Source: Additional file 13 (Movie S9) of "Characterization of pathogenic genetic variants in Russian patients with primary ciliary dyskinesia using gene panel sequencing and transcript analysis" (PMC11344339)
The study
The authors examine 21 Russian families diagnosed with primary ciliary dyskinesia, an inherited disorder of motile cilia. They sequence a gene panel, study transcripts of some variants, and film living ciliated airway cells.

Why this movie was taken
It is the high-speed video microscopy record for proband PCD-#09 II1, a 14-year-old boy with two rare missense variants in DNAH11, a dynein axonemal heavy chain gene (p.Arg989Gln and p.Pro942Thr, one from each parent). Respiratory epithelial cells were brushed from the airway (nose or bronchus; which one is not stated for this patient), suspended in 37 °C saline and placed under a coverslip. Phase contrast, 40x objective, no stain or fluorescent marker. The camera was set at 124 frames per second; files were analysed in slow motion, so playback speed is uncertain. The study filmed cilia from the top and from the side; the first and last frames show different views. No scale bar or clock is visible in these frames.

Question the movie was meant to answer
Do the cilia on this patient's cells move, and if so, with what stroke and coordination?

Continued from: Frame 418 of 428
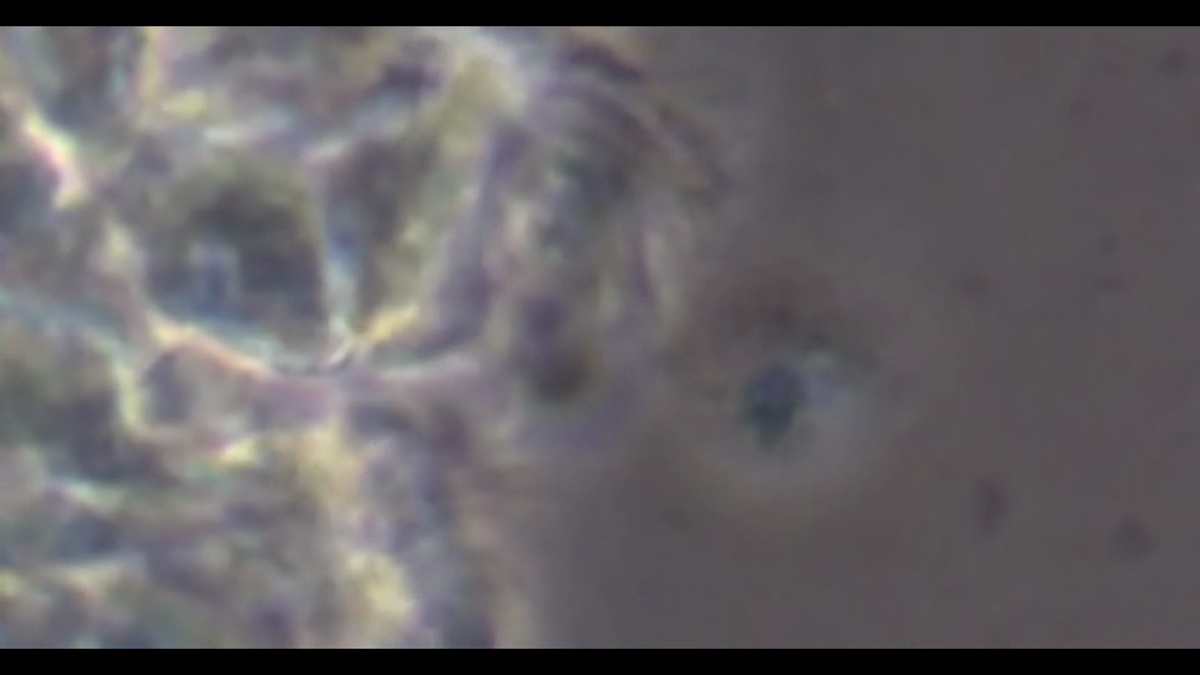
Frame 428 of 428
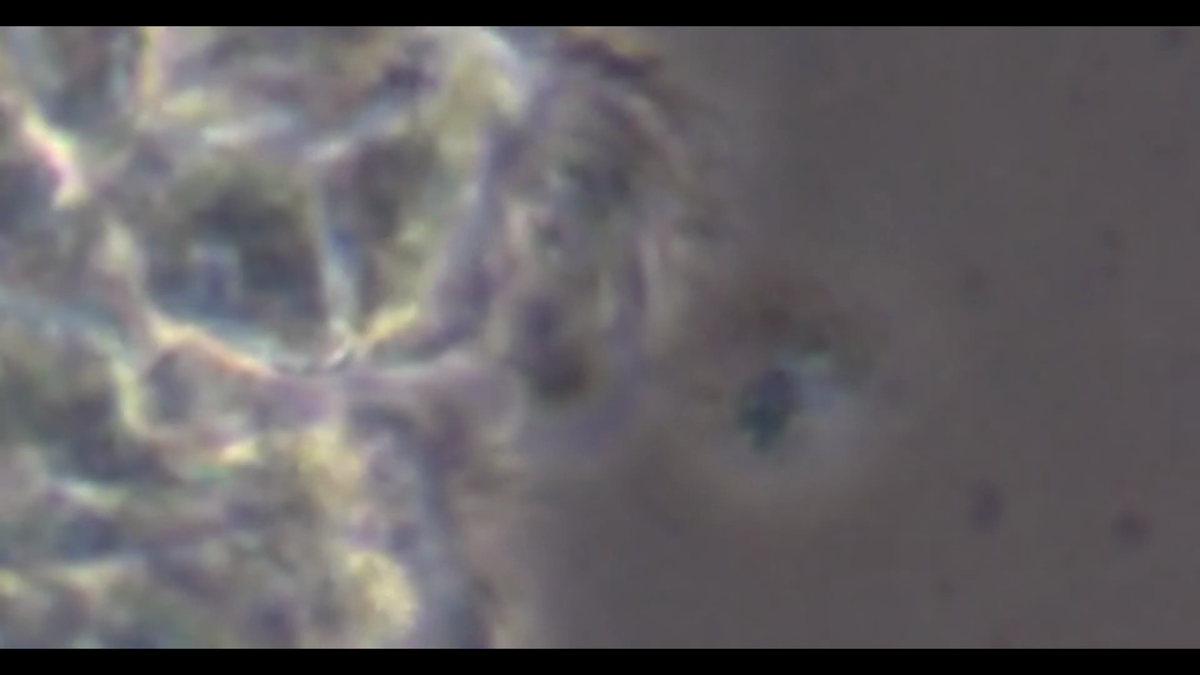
The outer cell's cilia continue their slow sweep. Their curved strands persist near the upper edge, gradually thinning and losing their outermost reach, while faint dark tips appear lower down, nearer the free body. The cell borders keep their places.

In these few frames, about 0.07 s at camera rate, the surface just behind the projections completes about one flicker and the margin farther along slightly more than one, while the outer cell advances only a small part of its swing. That direct comparison confirms that its roughly one cycle per second is a real difference between cells, whatever the exact time base.

The specks and halo-ringed body move too little to reveal pumping. Overall, this sample is a mosaic: cells that beat at ordinary or fast rates, one that swings slowly with splayed cilia, and a striated border in the first clump with no resolvable stroke. Working motors in most of these places argue against general loss of motility. Uneven, uncoupled beating could follow from weakened DNAH11, but local brushing damage could also slow or stop single cells, and the movie alone cannot choose between them.

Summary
Airway cilia bend when dynein arms use ATP to slide neighbouring microtubule doublets; coordinated bending moves mucus. DNAH11 is an outer-arm motor of the proximal cilium.

In the first clump (frames 1–201), cilia-like striations along the border kept their spacing and lean, with no resolvable stroke. Other cells there did move. An anchored patch beside a cleft beat through about four regular cycles, one per 50 movie frames, and two cells, one just inside the border, shimmered faster. Only 67 images are new, at least 0.54 s at camera rate. Taken so, the fastest shimmer would be about 51 per second, implausibly fast, so frames were probably skipped and rates here are unreliable.

Frame 202 cuts to a second clump, with 189 new images or 1.5 s. One outer cell's projections, probably cilia or bundles, swept toward a free body and down the flank (202 to about 300), returned (to 364), and swept again (to 428), about 0.94 cycles per second. Meanwhile the surface behind them beat near 13.6 per second and the margin farther along near 19. No useful transport was evident.

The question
The movie answers largely yes: cilia move on several cells, but unevenly. Slow swinging shows in frames 202, 256, 302 and 364; rhythmic beating beside it, and in the first clump's patch (frames 1, 25, 49), shows when successive frames are compared. Frames 1 and 163 show the border with no resolvable stroke, although a quiver could hide in the halo. Coordination between cells looks poor: neighbouring sites keep different rates, and the outer cell's projections often splay. Waves within the fast cells cannot be judged out of focus, and forward and recovery strokes cannot be assigned. In one DNAH11 study, beating ranged from almost static to hyperkinetic (PMC7690114). Some brushed edges are abnormal or static even in healthy children (PMC7545929), so the movie cannot establish the cause.

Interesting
1. *Neighbouring cells beat at very different rates.* Retained motor function may vary between cells, or brushing may have injured some. Confidence is high that the rates differ, low about why. Film many cells with a viability dye, then repeat after culture and regrowth of cilia.

2. *The slow cell makes a broad, curved swing.* DNAH11 loss can give stiff, low bending, so these missense variants might preserve bending, or tethered strands might exaggerate it. Confidence is low to moderate. Trace single cilia in original timestamped files and stain for DNAH11 along the axoneme.

3. *The halo-ringed body moves to and fro at the slow cell's pace, while specks drift steadily.* It moves with the sweep, turns back before the cilia do, then goes out again; it also trembles faintly near 19 per second, like the fast margin. Local pushing or a tether could explain this. Confidence is high for the movement, low for the cause. Track added beads near slow, fast and still cells, with bulk flow stopped.

